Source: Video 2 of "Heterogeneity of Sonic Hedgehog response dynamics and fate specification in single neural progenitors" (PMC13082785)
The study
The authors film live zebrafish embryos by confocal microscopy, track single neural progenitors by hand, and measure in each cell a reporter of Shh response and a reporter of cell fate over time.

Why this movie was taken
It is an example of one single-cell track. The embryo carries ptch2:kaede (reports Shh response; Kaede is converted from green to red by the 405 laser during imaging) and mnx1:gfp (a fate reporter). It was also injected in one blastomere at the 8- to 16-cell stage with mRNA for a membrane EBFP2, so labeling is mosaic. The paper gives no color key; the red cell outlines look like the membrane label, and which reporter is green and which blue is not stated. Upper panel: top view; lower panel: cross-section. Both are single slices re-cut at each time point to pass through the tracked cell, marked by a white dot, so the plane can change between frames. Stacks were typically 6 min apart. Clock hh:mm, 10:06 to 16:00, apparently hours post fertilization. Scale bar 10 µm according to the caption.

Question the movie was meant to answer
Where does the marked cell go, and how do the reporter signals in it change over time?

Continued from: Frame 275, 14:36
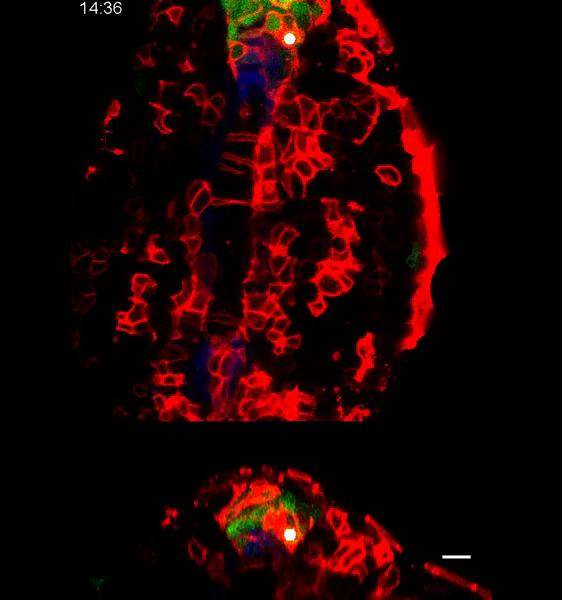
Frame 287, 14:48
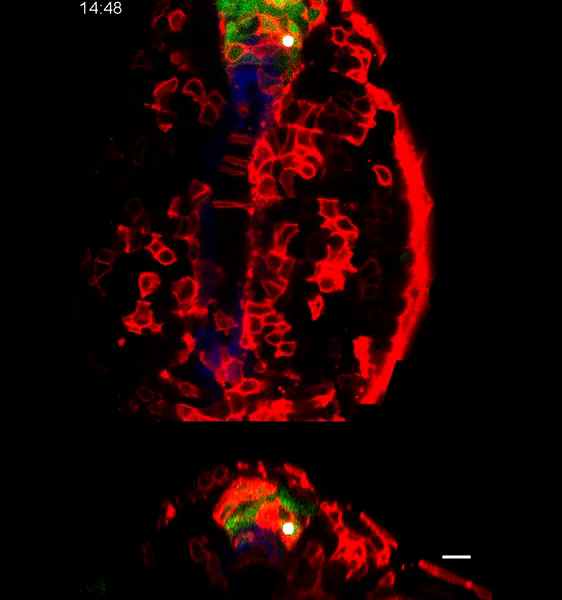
Shh response now outlines the notochord. The third signal runs along both sides of it, fainter on the tracked cell's side, leaves its interior dark, and joins a midline patch beneath the arch, together making a saddle over the notochord. Zebrafish adaxial muscle precursors beside the notochord and ventral neural cells both respond to Hedgehog (PMC3828767), and Kaede in companion embryos of this study has the same saddle shape. This makes ptch2:kaede the likely identity of the third signal. The flanking strips carry almost no second signal, so unconverted Kaede adds little to that channel, and the arch is probably mnx1:gfp, broad for a motor neuron reporter.

The tracked progenitor rises about 2 µm across both steps, roughly matching the crest, so it is probably lifted by the thickening keel. It gains only about 0.5 µm inward while the keel's opposite border and the notochord edge shift about 1–1.5 µm the same way, so convergence has stalled locally. The second signal surrounds it; the third lies just beneath and medial, and is not evident in the cell itself.

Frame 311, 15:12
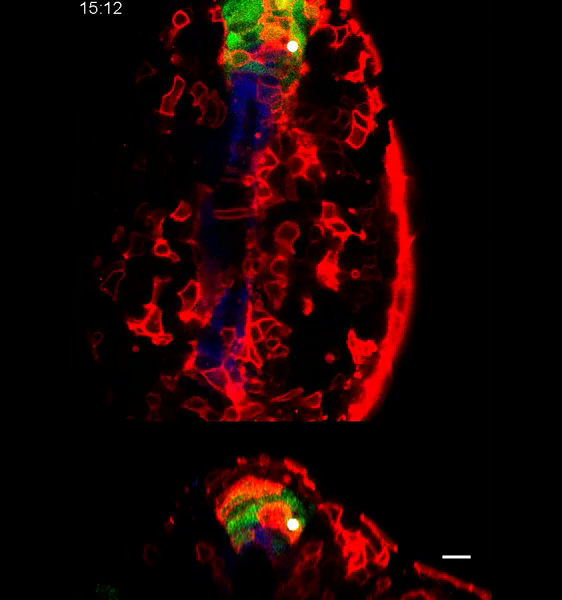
The second reporter, probably mnx1:gfp, keeps accumulating in the neural keel, filling more individual cells, some with the membrane label and some without. In section these cells form curved layers spanning the midline, as they would if cells from the two sides were stacking against or between one another.

The third signal, probably ptch2:kaede, also strengthens medially below them. Where the two territories meet, a few cells now appear to carry both signals, most clearly just medial to and below the tracked cell. Some ventral progenitors may therefore be responding to Shh while expressing the fate reporter, though overlapping neighbours could mimic this. The tracked cell sits at the keel's ventrolateral edge in membrane-labelled, second-signal-positive tissue, without clear third signal.

It rises about 1.5 µm by 14:54, then holds depth. It drifts about 1.5 µm outward while the keel's borders hardly move outward, so it has shifted laterally within the keel. Its shift of about 2 µm along the axis, mostly after 15:00, is shared by its neighbours and largely passive. A flank cell rounds up, possibly entering mitosis, but does not visibly divide.

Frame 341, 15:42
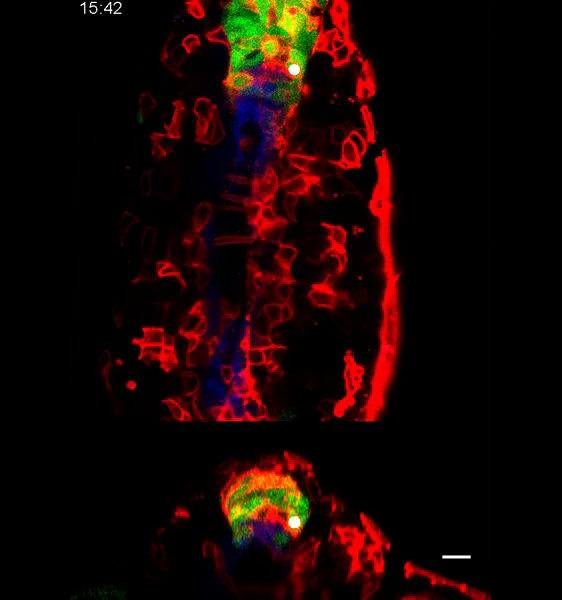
The neural keel holds its width while its fate reporter accumulates upward. In section the reporter-positive tissue stays about 29 µm wide, but its upper limit climbs 3–4 µm, faster than the crest, which rises only about 1 µm; most of this is therefore cells near the top switching on or brightening rather than growth in height. The tracked progenitor shifts about 8 µm along the axis, faster after 15:30, but its neighbours and the transverse notochord cells shift similarly. It is therefore mainly carried, by axial extension or embryo drift, gaining less than 1 µm in height.

The second signal now fills cells up to the keel's top, whereas the third stays ventral, flanked by a weakly double-positive cell on each side. That ventral restriction is what a Shh response should show, and fits ptch2:kaede for the third signal. The tracked cell sits just dorsolateral to it, probably second-signal-positive, with third signal no higher on its dorsal and lateral sides than in dorsal keel cells.

The rounded flank cell becomes angular again without visible daughters, so mitosis remains unsupported.

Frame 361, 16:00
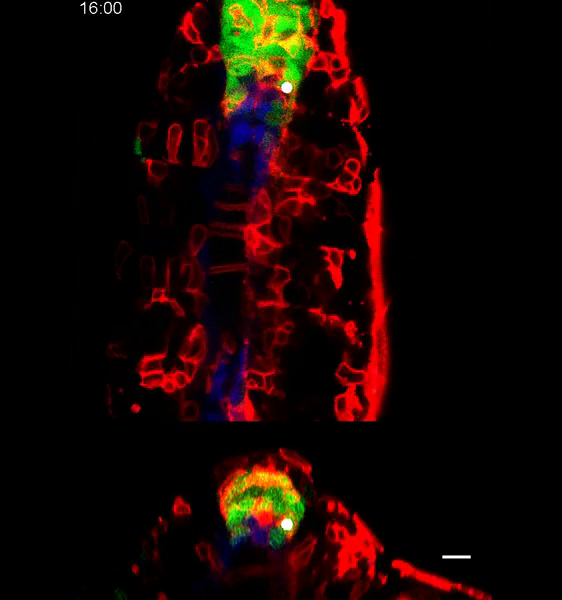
The keel is still moving along the body axis. The tracked progenitor shifts steadily, about 6 µm, its neighbours about 7–8 µm, and cells and notochord farther along about 8–9 µm. Most of this is shared and could be drift or bulk flow, but the small gradient suggests some tissue extension. The cell also moves 2–3 µm inward, but the keel's borders shift 1–2 µm the same way, leaving perhaps 1 µm of real convergence at almost constant depth.

The second signal, probably mnx1:gfp, fills the flanking keel cells more strongly. The third, probably ptch2:kaede, remains ventral, and the double-positive cell just below and medial to the dot is clearer. Because cells beside the notochord carry the third signal almost alone, unconverted Kaede does not readily explain this overlap, and true coexpression is likelier. The tracked cell ends ventrolaterally beside that territory, probably second-signal-positive. A faint rise in third signal on its medial side is no more than the bright neighbours there would produce, so its Shh response stays unproven.

One flank cell appears flask-shaped, then rounded with a small bulge, and finally leaves only fragments; rounding, death or passage through the plane could explain this.

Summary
Neural progenitors converge on the midline, stack into a solid keel and switch on reporters as they approach the Shh source. From 10:06 to 12:06 the tracked progenitor moved about 47 µm inward and rose about 16 µm over the domed plate, with no clear reporter of its own. It moved mostly with its neighbours, in uneven steps from about 11:30. The straight column I first read as the midline is more likely tissue flanking the notochord, whose transverse cells became clear by 13:36.

The second signal appeared faintly at the cell's edge by 12:18, ran through it as a slanting streak by 12:36, and filled individual keel cells by 14:36. The third, first visible at 12:36, gathered ventrally and beside the notochord. By 16:00 the second-signal tissue formed a compact keel about 29 µm wide, and the cell lay in its lower part. From 13:24 its sinking was slight and brief; tissue thickening above it did more to bury it.

Distances assume the caption's 10 µm bar. On that scale labelled cells are only about 6 µm apart, less than the 7 µm nuclei of a companion embryo, so true distances may be larger.

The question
Mostly answered for the path, partly for the reporters. The cell goes from far lateral plate (10:06), through rapid convergence (12:06, 13:00), to the ventrolateral keel. It was nearest the keel's midline at about 14:36 (7 µm) and ended about 9 µm away.

The third signal is probably ptch2:kaede and the second mnx1:gfp. The third borders a dark notochord and fills ventral neural tissue, as Kaede does in the companion embryos, and those bordering cells carry almost no second signal. On this reading, the cell's mnx1:gfp begins at about 12:18–12:36 and the signal around it rises about fivefold from 13:00 to 16:00, with neighbours contributing after about 14:00. Its Kaede never clearly exceeds background, although Kaede-rich cells lie just medial to it. Its fate cannot be read, because mnx1:gfp here fills nearly the whole keel.

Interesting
1. Cells carrying both signals flank the ventral third-signal domain on each side at 15:42–16:00. They could be progenitors whose Shh response and fate are still being resolved. Confidence is moderate for overlap, low for its meaning; unconverted Kaede is an unlikely cause. Test: image each reporter alone with nuclear segmentation, then track these cells to their fates.

2. Labelled and unlabelled cells form curved layers across the keel (15:12–16:00), which could mean that cells from both sides interdigitate. Confidence is low to moderate, because the section is re-cut, and in the normal zebrafish neural rod cells rarely enter the other side except through midline divisions (PMC4022452). Test: label left and right plates differently and follow them in fixed planes; disrupting midline crossing would show whether it affects fate patterning.

3. The probable fate reporter appears in the tracked cell by 12:36 without detectable Kaede, then spreads through the whole keel while Kaede stays ventral. Early mnx1:gfp may therefore be broad and not a direct readout of strong Shh response, though Kaede could simply be harder to detect. Confidence is moderate for the pattern, low for the cause. Test: compare mnx1 and ptch2 transcripts in these cells, with and without the Smoothened inhibitor cyclopamine.

